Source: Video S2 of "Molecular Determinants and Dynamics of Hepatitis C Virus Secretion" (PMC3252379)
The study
The authors combine an RNA interference analysis of host genes with live imaging of the hepatitis C virus core (capsid) protein in Huh-7.5 human hepatoma cells, to study how virus leaves the cell.

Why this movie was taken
It shows the TC-core virus, a J6/JFH-1 virus with a tetracysteine tag in core and NS2 present. Companion movies show a bicistronic version and one lacking NS2, a viral protein needed for assembly. Cells were electroporated with viral RNA and stained 72 h later with ReAsH, a dye that binds the tag; bright signal reports tagged core. Single grey channel, one panel, spinning disk confocal, 100x objective, live at 37°C. The paper states 200 ms exposures every 2 s and playback at 10x real speed; no clock or scale bar is visible in the first and last frames. The caption calls it a montage of a single punctum and cites Figure 4A, but the text points to Figure 5A, and the frames show a wider field with many puncta.

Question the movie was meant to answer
How do the labelled core puncta behave over time in cells carrying this virus?

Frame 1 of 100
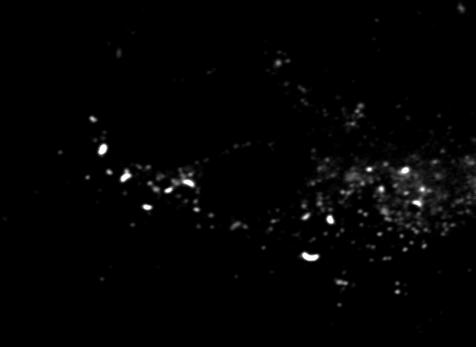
These Huh-7.5 hepatoma cells are making hepatitis C virus, and ReAsH bound to the tetracysteine tag reports where its core protein sits. From other work, core is cleaved from the viral polyprotein at the ER and coats lipid droplets. NS2 then helps bring core, the envelope proteins and the replication machinery together, so that RNA-loaded capsids bud into the ER. Virions leave through the secretory pathway, where core puncta can ride microtubules. With NS2 present, assembly should be possible, so the movie asks which puncta travel and which stay put.

At 72 h, core is already plentiful and unevenly distributed. Many small, dim puncta crowd the cytoplasm on one side of a dark oval that is probably the nucleus, since puncta line its rim and are absent inside. A smaller group lies on the opposite side. The faint haze among the dense puncta may be core on ER or out-of-focus puncta. A few much brighter bodies, one crescent-shaped, probably hold large amounts of core, perhaps capping lipid droplets; without a droplet marker this is a guess, and ReAsH can also bind cellular cysteine-rich proteins. The small puncta are the better candidates for transport carriers, but a single frame cannot show movement or distinguish virions from unassembled core.

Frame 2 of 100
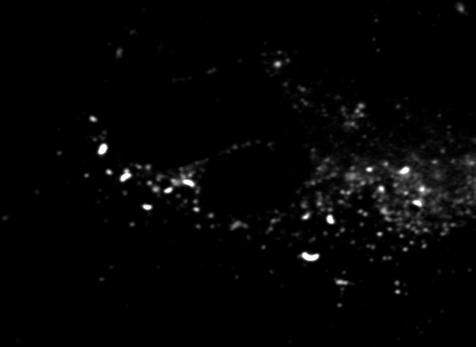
Most of the core stays where it was over this single step, about 2 s if each frame is one acquisition. The bright bodies, including the crescent, keep their positions and shapes, and nearly every small punctum beside the nucleus can be matched to its earlier place. A cargo on a microtubule motor at roughly 1 µm/s would have moved several punctum widths, so most puncta are probably tethered, perhaps to ER or lipid droplets, or paused between runs. One interval cannot tell these apart.

Core also shows more clearly as a fine beaded line along the upper nuclear rim, supporting the nucleus reading and fitting core on the nuclear envelope or adjoining ER. Dim puncta and haze strengthen across the field at once, which points to focus or video encoding rather than new core. One bright body borders a small round dark space, as a partial droplet cap would, though no lipid marker confirms it.

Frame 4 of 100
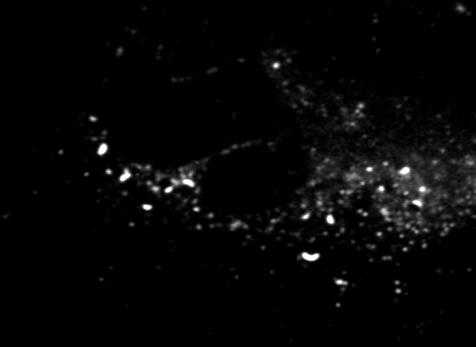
Over two more steps, about 4 s at the stated rate, the core still shows no clear long-range transport. The bright bodies, the crescent among them, hold their positions, and so do most small puncta in the dense perinuclear cytoplasm. Persistence over a second interval strengthens the case for tethering, though motor cargoes can also pause this long.

A few puncta do shift slightly. The bright one at the upper end of the scattered group, near the tip of a narrow arm of cytoplasm, creeps toward the dark area in both steps, by less than its own width, while its neighbours barely move. The small elongated body below the crescent keeps its length and a smaller lobe at one end; only a faint signal just beyond that lobe comes and goes. It may be one structure or two core puncta lying side by side. Such short displacements fit local jostling of a tethered organelle or slow movement of the membrane carrying it, better than a motor run.

The beaded rim line also borders a second, larger dark area with its own faint edge, possibly another nucleus, so this core may lie in thin cytoplasm between two nuclei.

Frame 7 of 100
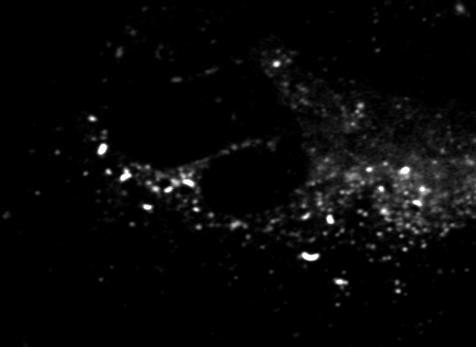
Most core still does not travel. Over roughly 6 s more, the crescent, the other bright bodies and the clustered puncta beside the nucleus all keep their places. A motor cargo on a steady run would have crossed several micrometres in that time, so these puncta are probably held on ER or lipid droplets, though longer pauses remain possible.

The clearest displacement is at the sparse outer side of the opposite group, where one dim punctum shifts outward by about its own width while brighter neighbours barely move. That could be a small, loosely held carrier, but the step is too short to tell diffusion from transport.

The bright punctum at the upper end of the scattered group does not continue its earlier creep and now shifts slightly another way, which favours local jostling. The elongated body still carries its smaller lobe, so nothing has yet separated from it. The stronger haze spans the cytoplasm, so it is not evidence of new core.

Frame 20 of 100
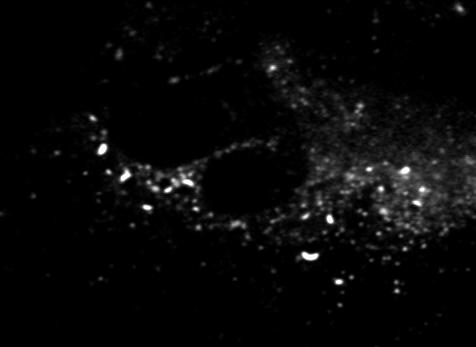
Over about 26 s at the stated rate, most core stays anchored: the crescent, the bright bodies beside the nucleus and most of the clustered puncta keep their places, so pauses of a few seconds no longer explain them well.

Mobility shows instead in a few peripheral puncta. Below the crescent, the smaller lobe of the elongated body pulls away between about frames 8 and 15 and comes to rest as a separate small punctum, its centre two to three punctum widths from the now compact body. The two lobes were already distinguishable at the start, so this is probably two adjacent core structures parting, although fission of one structure cannot be excluded. Its slow pace suggests diffusion or drift of a membrane carrier more than a steady motor run.

The bright punctum at the upper end of the scattered group holds still, then from about frame 13 moves roughly its own width toward the dark area. That sustained direction weakens my pure-jostling reading; slow movement of its host membrane is plausible. It also dims, probably by leaving focus, so core loss cannot be inferred.

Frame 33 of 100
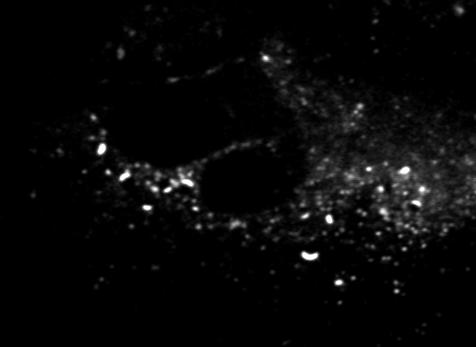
Most core remains anchored for another 26 s or so, while one punctum changes direction, makes a small excursion and then stops. The bright punctum at the upper end of the scattered group ends its approach to the dark area at about frame 20 and turns outward along that area's edge, toward the tip of the cytoplasmic arm. It moves fastest between about frames 24 and 27 and then stays within about half its width, having travelled roughly two of its own widths. Its dimmer neighbours stay close to their places, so drift of the whole cell cannot account for the step.

Such turning and start-and-stop movement fits a carrier pulled briefly by a weakly engaged motor, or a slowly remodelling ER tubule carrying core with it. Averaged over the excursion it is far slower than a free run on a microtubule, and constrained diffusion is still possible. The punctum is bright again at its new position, which supports focus rather than core loss as the cause of its earlier dimming.

The punctum that parted from the elongated body stays near its new resting place. The crescent and perinuclear bodies still behave like stored core, probably at lipid droplets or ER.

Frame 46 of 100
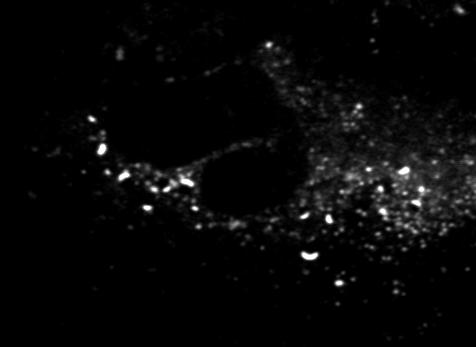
The same core-bearing punctum that stepped outward earlier now resumes its movement while nearly all other core stays anchored. From the narrow arm of cytoplasm beside the large dark area, it advances to the arm's tip, away from the dense perinuclear core. It moves steadily to about frame 39, pauses to about 42, then resumes, covering roughly two of its own widths. Nearby dim puncta and the bodies deeper in the cytoplasm keep their places, so cell drift or refocusing cannot explain it.

Persistence with a pause makes free diffusion less likely. The average speed is probably below 0.1 µm/s, although there is no scale bar, and that is too slow for an uninterrupted motor run. A motor pulling against a tether, or a slowly extending ER tubule carrying core, would fit. In a related live-imaging study, small core puncta moved along microtubules and nocodazole slowed them [PMC3197604], but neither microtubules nor membranes are labelled here.

A few faint puncta in the thin outer cytoplasm disappear, but they lie near the detection limit and may have left focus, so this is not evidence of secretion. The crescent remains fixed, consistent with stored core.

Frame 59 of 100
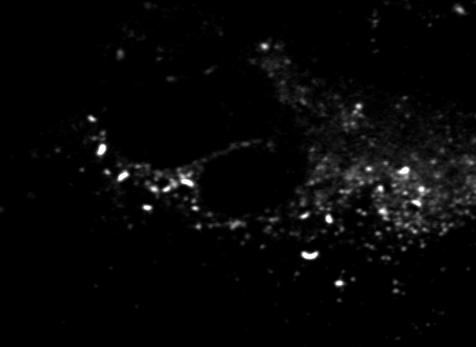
Most core remains anchored, and the one carrier that seemed to be heading outward turns back abruptly. The bright punctum at the tip of the narrow cytoplasmic arm advances about one more width, slows and dims by frames 50–52, then jumps back about its own width in a single interval, between frames 52 and 53. It brightens again as it returns, so it probably moved in depth as well as sideways. It then pauses to about frame 58 before edging sideways toward the large dark area. The bodies deeper in the cell have barely moved.

This reversal weakens my reading of persistent outward transport. An abrupt recoil after a slow advance would suit a carrier pulled against an elastic tether, or an ER tubule that extends and snaps back; opposing motors on one carrier could do it too. Without labelled membranes or microtubules these cannot be separated.

The crescent and perinuclear bodies still behave like stored core. Haze and many small puncta look dimmer by frame 59, but broadly across the cytoplasm, so bleaching, focus or encoding is likelier than core being exported.

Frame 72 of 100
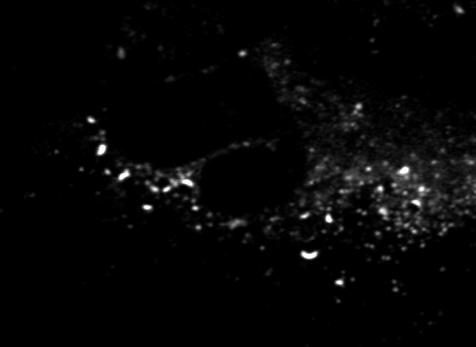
The carrier at the tip of the narrow cytoplasmic arm now makes the longest sustained displacement so far, while nearly all other core stays anchored. It advances until about frame 63, nearly stalls to about 65, jumps more than its own width in the next interval, then creeps the same way, ending about four of its own widths from its start. It has separated from the arm's dim puncta and follows the edge of the large dark area, probably a nucleus, toward the faint puncta lining its upper rim.

The sideways drift seen at the end of the previous interval was the start of this excursion. Its persistence, pause and alignment with the rim suggest movement along a track or membrane around the nucleus, possibly intermittent motor pulling or ER remodelling. On average it is much slower than an uninterrupted microtubule run, but its quickest step, probably a few tenths of a µm/s, comes closer to motor speeds. Its route gives no evidence of secretion.

The crescent and perinuclear bodies remain fixed, so mobility belongs to a small minority of puncta.

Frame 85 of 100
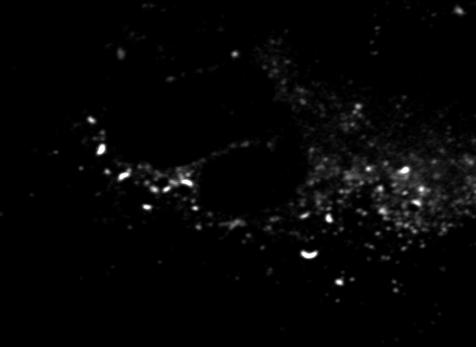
The mobile carrier makes one more short run along the edge of the large dark area and then nearly stops, while almost all other core remains anchored. It covers more than its own width between frames 72 and 74, most of it in a single interval, creeps the same way until about frame 81, and then slips slightly back by frame 85, too little to call a reversal. The faint puncta at the arm it left shift much less, so cell drift cannot explain the run.

This burst followed by a near-stall strengthens the case for intermittent motor pulling against a load or tether, although a remodelling ER tubule would still fit. The carrier is still heading toward the faint puncta lining the upper rim but has not reached them, so no fusion or delivery is seen.

The crescent and the bright bodies in the dense cytoplasm have now kept their places for nearly three minutes at the stated rate, as expected of core held on a stable organelle, probably lipid droplets or ER. The crescent looks somewhat thinner, but its length is nearly unchanged and puncta dim generally, so core loss or reshaping cannot be inferred. In related work, core caps sat on nearly immobile lipid droplets [PMC3197604].

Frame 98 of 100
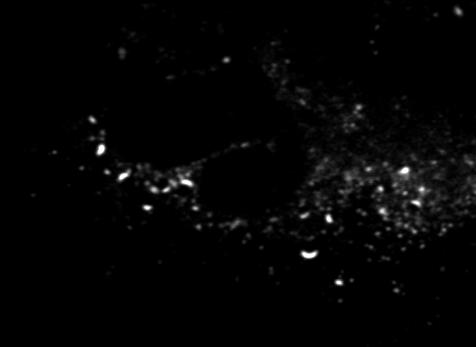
The mobile carrier resumes its journey along the edge of the large dark area, while nearly all other core stays anchored. After the slight slip-back, it creeps until about frame 89, moves fastest to about 92, then slows again, covering nearly two of its own widths, including the ground it had lost. The faint puncta on the rim ahead hold their places, so the gap to them narrows by about a third through the carrier's own movement. It has still not reached them, and no fusion or delivery is seen.

So the near-stall at frame 85 was another pause, and repeated runs in one direction make tethered diffusion less likely for this stretch. Intermittent motor pulling or slow ER remodelling along the nuclear edge both still fit.

In the dense cytoplasm one small punctum dims gradually without moving; loss of focus or bleaching could explain this as well as core loss. The crescent and other bright bodies remain fixed. Overall, the movie shows mostly immobile core, probably on lipid droplets or ER, one clear start-and-stop mover, a few smaller shifts, and no visible virus release.

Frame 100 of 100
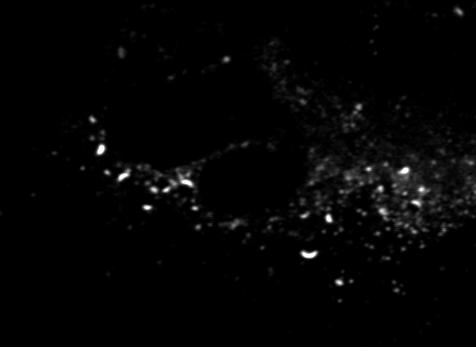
The core did not visibly relocate over these last two steps, about 4 s at the stated rate. The mobile carrier at the edge of the large dark area holds its place, still short of the faint puncta on the rim ahead, so the movie ends with it paused and its destination unknown. The crescent and the bright bodies in the dense cytoplasm keep their shapes and positions, as expected of core held on a stable organelle. Brightness flickers among the dim puncta are no larger than those between neighbouring frames, so they show neither assembly nor export.

My repeated statement that nearly all other core is anchored should be limited to puncta bright or isolated enough to follow. A dim carrier running at about 1 µm/s would jump roughly 2 µm between acquisitions and could be lost among the crowded puncta. NS2's contribution to the slow movements cannot be judged without the companion movies.

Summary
Hepatitis C core is made at the ER and, from other work, coats lipid droplets before NS2-assisted assembly and exit through the secretory pathway. At 72 h these cells hold abundant ReAsH-labelled core, crowded in cytoplasm beside dark areas that are probably nuclei. Over about 198 s, if each frame is one 2 s acquisition, about nine in ten of 91 bright puncta end within their own width of where they began, probably held on lipid droplets or ER. By frame 20 (38 s) a small punctum stands apart from an elongated body, but it was already a separate lobe in frame 1, so fission is not shown. One bright punctum can be followed throughout. It turns outward along a cytoplasmic arm near frame 20 (38 s), reaches the tip by frame 46 (90 s), jumps back between frames 52 and 53 (102–104 s), then leaves the arm and follows a dark area's edge in bursts and pauses (frames 59–100, 116–198 s). Neither assembly nor release is seen.

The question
The movie answers partly. Core puncta fall into two behaviours: a large, essentially immobile majority (compare frames 1 and 100) and very few start-and-stop movers. The clearest mover is seen in frames 7, 46, 72 and 100, ending about nine of its own widths from its start. There is no scale bar, but plausible scales give an average below about 0.1 µm/s, well below a free motor run; its quickest single steps, perhaps 0.2–0.6 µm/s, approach motor speeds. The interval is also uncertain, because clocks in companion movies show 2 s in some and 5 s in others. Fast carriers could be missed among crowded puncta. In a companion with labelled tubulin, a punctum moves slowly beside a filament, and related work found core puncta on microtubules, slowed by nocodazole [PMC3197604]. Whether this mover is a virion, or uses microtubules, is not shown. Bright bodies also stay put in the companion lacking NS2, but one different field cannot settle whether NS2 enables movement.

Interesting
1. The mover follows the edge of a dark area through repeated bursts and pauses, close beside a faint beaded strand of core. It may be a carrier on perinuclear microtubules, or core on remodelling ER. Its one-interval recoil at frames 52–53 suggests an elastic tether or retracting tubule. Confidence is moderate for track-like guidance, low for mechanism. Nocodazole plus labelled microtubules and ER, imaged faster, would separate these.

2. The crescent looks thinner by frames 72–100 than in frame 1, and another bright body shows a clearer arc. The crescent keeps nearly its full length as its saturated area shrinks, so loss of saturation, revealing core caps on lipid droplets, is likelier than true reshaping. Related work saw such caps on nearly immobile droplets [PMC3197604]. Confidence in caps is moderate. A lipid dye and unsaturated three-dimensional imaging would test this.

3. Core forms a persistent beaded line between two dark areas (frames 7–100). If these are nuclei, core may occupy ER or nuclear envelope squeezed between them, in a binucleate cell or two neighbours. Confidence is low to moderate. DNA, lamin, ER and plasma-membrane markers would decide, with uninfected ReAsH-stained cells controlling for nonspecific dye.

